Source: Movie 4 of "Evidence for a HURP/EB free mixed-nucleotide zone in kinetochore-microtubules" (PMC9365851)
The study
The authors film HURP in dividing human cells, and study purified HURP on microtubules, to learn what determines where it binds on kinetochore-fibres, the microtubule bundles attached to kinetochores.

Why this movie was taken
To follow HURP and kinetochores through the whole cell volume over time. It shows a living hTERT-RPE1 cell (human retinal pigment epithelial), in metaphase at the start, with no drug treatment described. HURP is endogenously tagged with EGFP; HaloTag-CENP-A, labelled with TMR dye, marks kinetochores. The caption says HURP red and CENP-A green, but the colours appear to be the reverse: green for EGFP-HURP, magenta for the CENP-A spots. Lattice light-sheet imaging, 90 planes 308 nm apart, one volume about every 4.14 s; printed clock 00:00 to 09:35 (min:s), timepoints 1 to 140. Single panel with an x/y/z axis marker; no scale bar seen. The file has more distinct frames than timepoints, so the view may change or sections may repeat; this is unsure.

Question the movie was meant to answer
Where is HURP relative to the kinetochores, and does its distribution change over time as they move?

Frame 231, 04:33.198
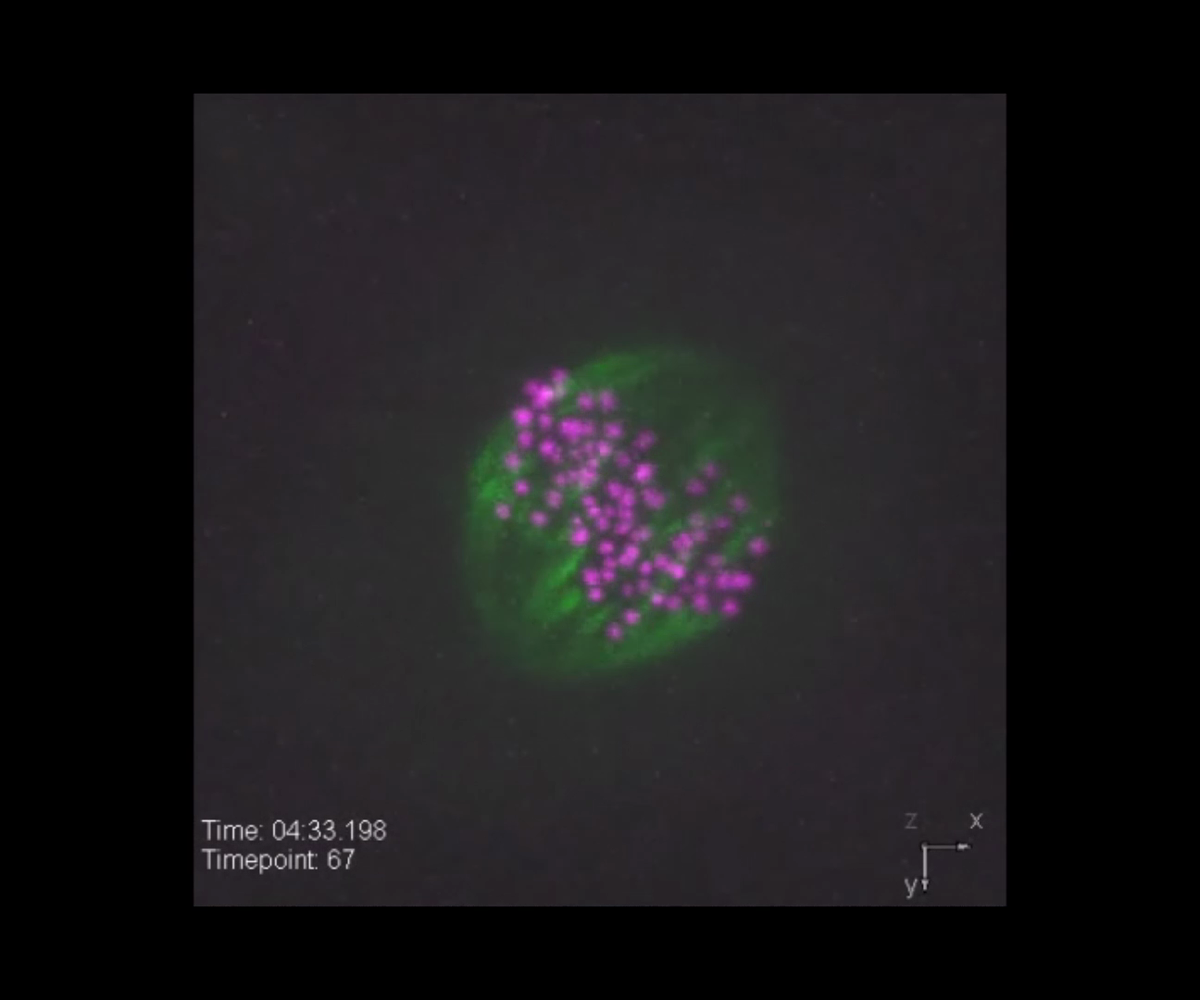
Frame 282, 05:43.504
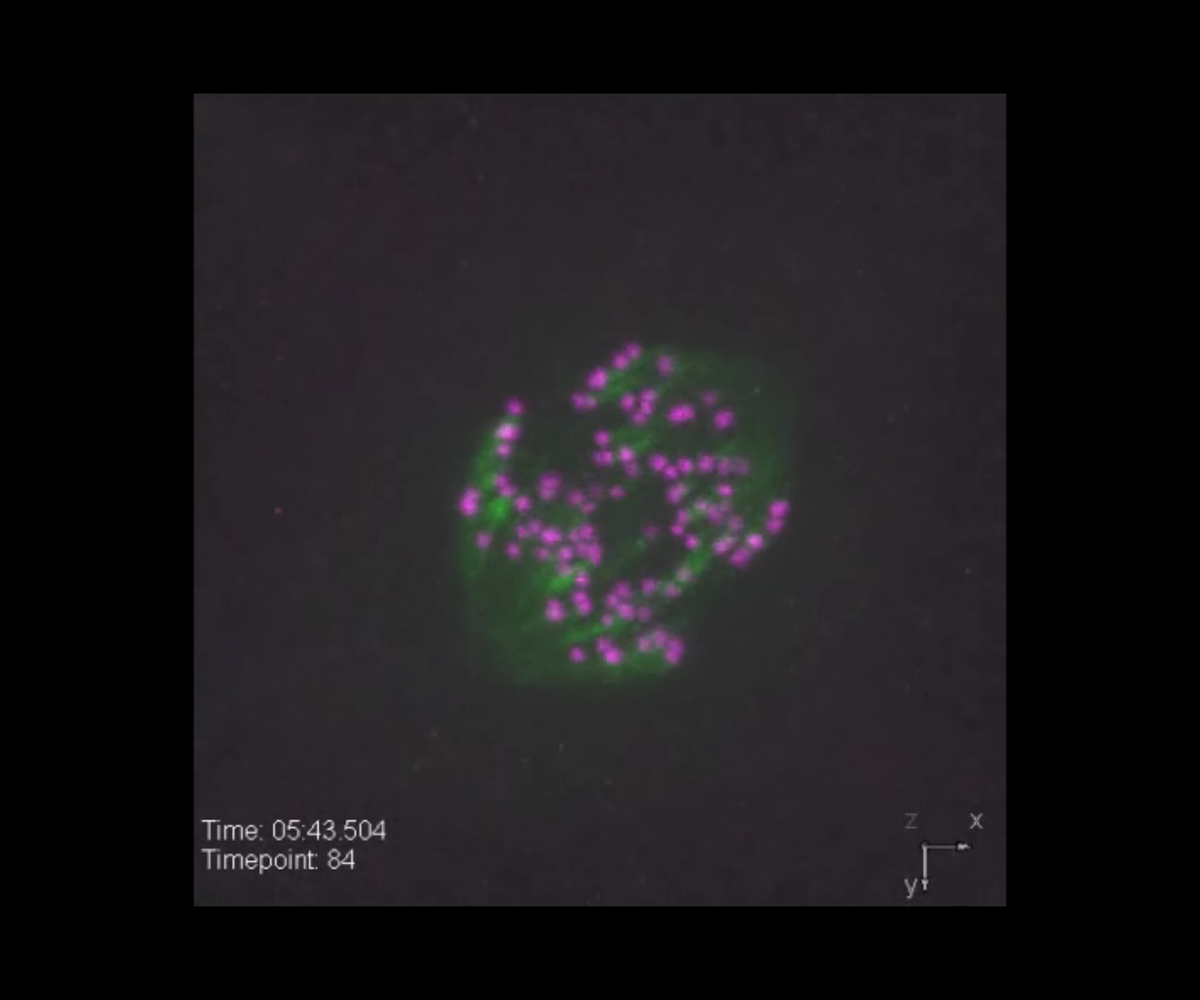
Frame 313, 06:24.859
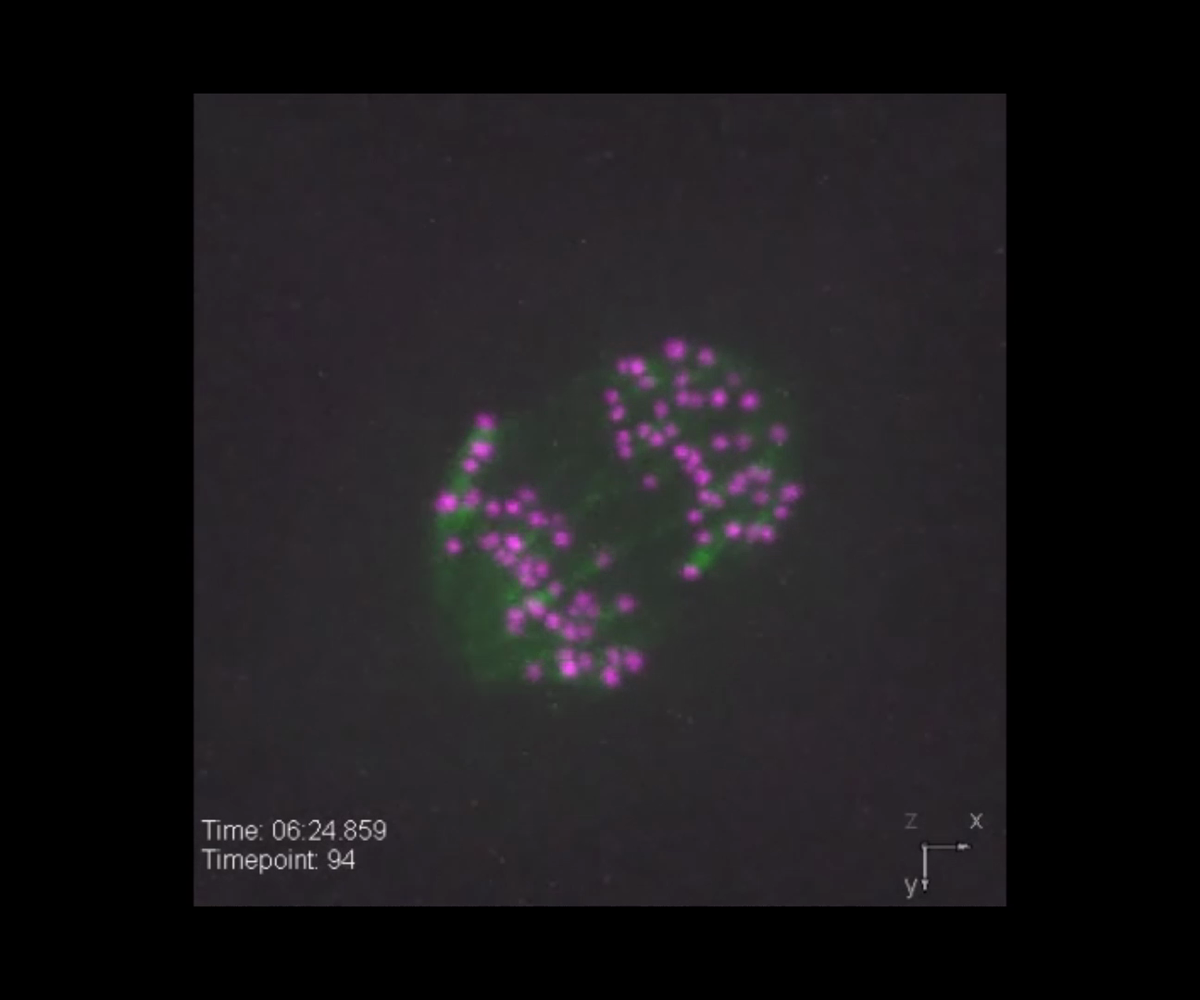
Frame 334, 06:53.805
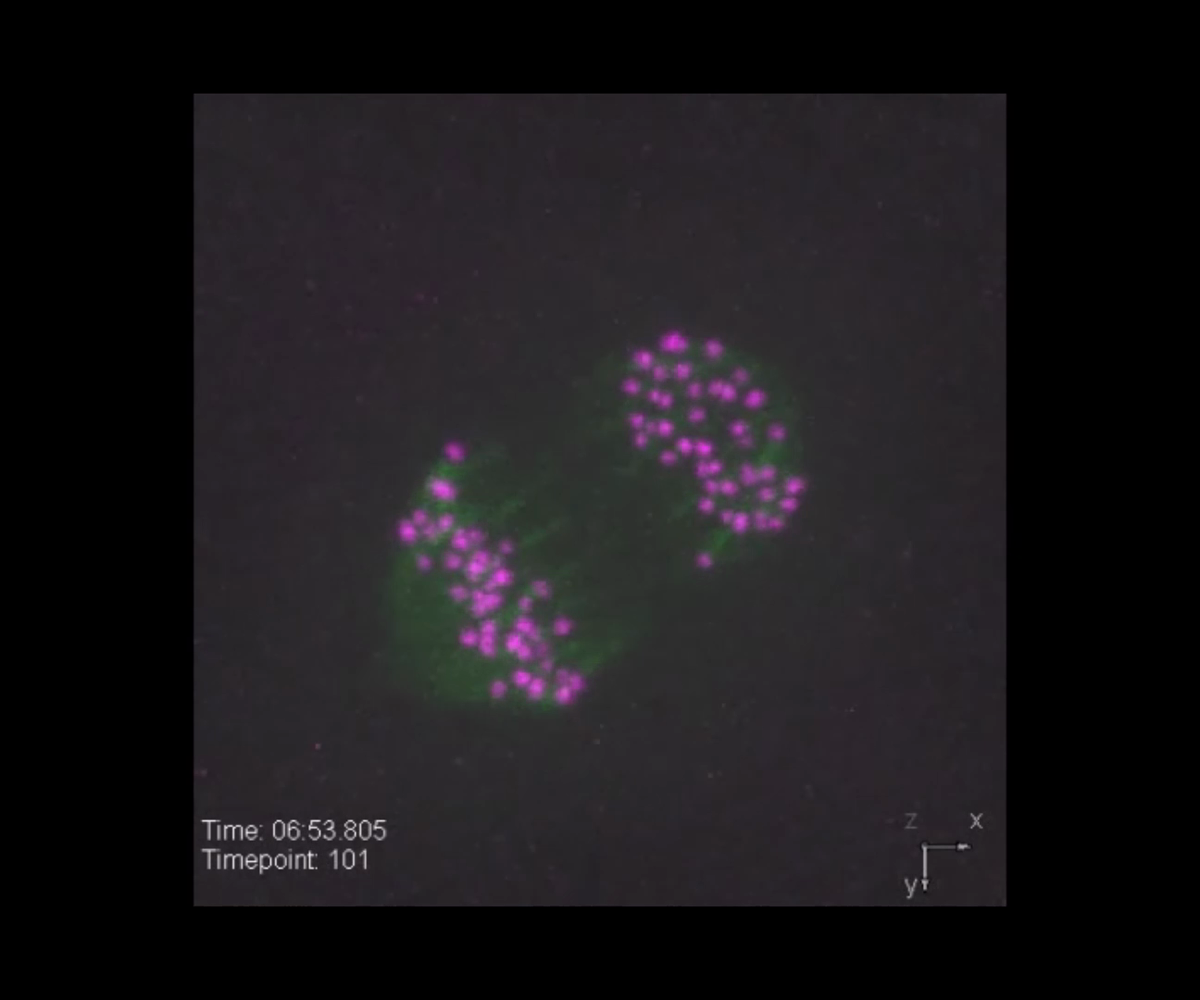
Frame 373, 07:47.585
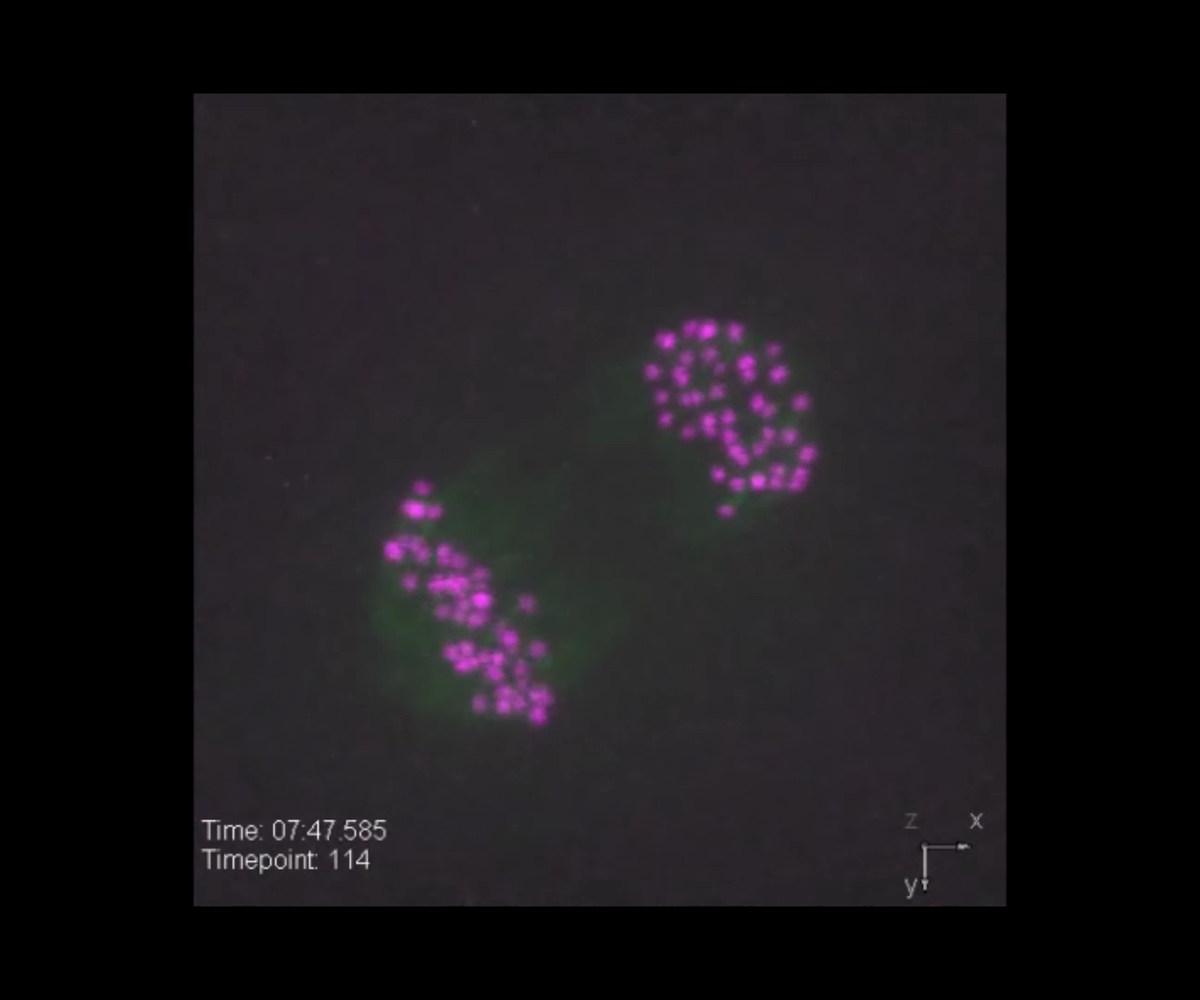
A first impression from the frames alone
A trailing kinetochore carries a compact HURP stretch like a comet while its fibre should be shortening. Frames: from about 05:43 a short bright HURP stretch abuts the poleward side of this CENP-A spot and travels with it through 06:37, when it is among the brightest EGFP structures of its half-spindle. It weakens sharply by 06:53 and leaves a faint remnant. Inference: a stretch left on fixed lattice would be consumed as the kinetochore advanced, so HURP may be retained or re-bound near a shrinking end until shortening is nearly over. Alternatives are whole-fibre sliding toward the pole, or one fibre lying unusually flat in the projection.

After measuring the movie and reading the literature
HURP patch keeps pace with one anaphase kinetochore
In one of one late-separating anaphase kinetochores followed in one cell, a micron-long HURP patch keeps a nearly constant distance behind the moving kinetochore for about 50 seconds and then fades locally before the movement ends; whether the protein is re-bound, slides with the fibre or is carried is untested.

What is missing comes first: no tubulin, pole or photomarked HURP exists here, and none of the five other movies opened showed anaphase in sampled frames. The cause is therefore untested, and everything concerns one kinetochore in one cell.

The sighting is real. A late-separating kinetochore has a bright HURP stretch directly poleward of it, the brightest green peak of its half in 16 of 16 timepoints from tp83 to tp98. It is not one of a kind: some mates exceed its poleward asymmetry at tp82, tp83 and tp87, and the other half holds comparable spots.

The patch keeps pace. Between tp84-86 and tp90-92 the kinetochore advances 0.70 µm, the HURP peak 0.70 and the far edge 0.69, whereas the halo edge, a rough stand-in for the pole side, moves 0.26 with a range of 0.11 to 1.11. Over tp87-92 the contrast is clearer: 0.52 against 0.11. So a stretch static in the image is excluded, and some shortening is likely but not proved, because the range allows full translation in the longer window and the mates also move. I earlier said most of the motion was shared; that was too strong.

Two findings limit the reader's reading. When the kinetochore backs up by 0.23 µm at tp92-95, the HURP peak stays in place, so protein is not simply attached to it. And the stretch halves between tp97 and tp101 although the kinetochore goes 1.8 µm further in the image and 0.76 µm nearer the halo edge. Retention until shortening is nearly over is contradicted in this event. Mates are flat during the fade, so it is local, by unbinding or by tilt.

The likeliest account is the source's own: HURP exchanges in about 10 s and, on fibres that are not growing, settles into a profile centred on the kinetochore and peaking near 0.5 µm. Such a zone would follow the kinetochore without being carried (inference). Against this, in Movie 1 the far edge of a metaphase stripe followed the kinetochore in 0 of 4 leading passes of one pair, so either anaphase differs or the saturated display hides it.

The source shows early anaphase stills of this cell without analysing them. Another group saw photoactivated HURP move poleward faster than flux in arrested metaphase. What is left as new is one anaphase example and its local fade: modest, and worth a photoactivation test with pole markers.

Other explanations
1. Whole-fibre or half-spindle sliding toward the pole, about 25%. For: halo edge moves +0.26 µm of the kinetochore's 0.70, with a range [0.11, 1.11] that includes full translation; mates move 3.33 to 4.34 µm over tp84-92. Against: over tp87-92 the halo edge moves 0.11 [0.00, 0.33] against 0.52. The pole is unseen, so minus-end flux is not excluded.
2. HURP physically retained and carried on the shrinking end, about 7%. For: 1:1 co-movement. Against: when the kinetochore backs up the peak does not; fast exchange.
3. Neighbouring fibre or fibre tilting in depth, about 10%. For: projection only. Against: sharp boundary at one spot and shared motion. Tilt could also cause the fade.
4. Bleaching, bleed-through or display, about 3%. Against: signal is beside the spot; mates are flat during the fade.
The reader's clause 'until shortening is nearly over' is contradicted in this event: after tp97 the kinetochore goes a further 1.8 µm in the image and 0.76 µm closer to the halo edge.

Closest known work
PMC9365851 (source, opened): HURP contiguous with the kinetochore on depolymerising fibres, fast exchange, model. Left as new: one anaphase fibre followed, and its local fade.
PMC10361663 (opened): in MG132-held metaphase, photoactivated HURP moves poleward at 1.53 µm/min against tubulin flux 0.69; supports mobility beyond flux, but no single anaphase fibres.
PMC11549086 (opened by search terms): HURP and Kif18A control microtubule length; no anaphase passage returned.
PMC5674893 (abstract opening in search only): outer kinetochore components track depolymerising ends; no HURP.

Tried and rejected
My first report said most of the motion is shared with the half-spindle. Repeating the measure over angles and thresholds did not support that: the halo edge accounts for roughly a third (0.26 of 0.70 µm), with a wide range. Withdrawn.
The first far-edge measure without a local floor ran to the scan limit; replaced. Far edge after tp98 is unreliable at low contrast.
Movie 1 inset (saturated display, one pair): lower fibre pass 1, far edge 458-462 px while the kinetochore advanced 59 px; pass 2, far edge 475 to 441 px, moving back toward the kinetochore; upper fibre pass 1, 149-158 px over 64 px of advance; upper pass 2, 136-164 px over 80 px. 0 of 4 carried. Movie 2 inset dropped: overlays disturb spot finding.
Opposite-half asymmetries are confounded by overlapping fibres.

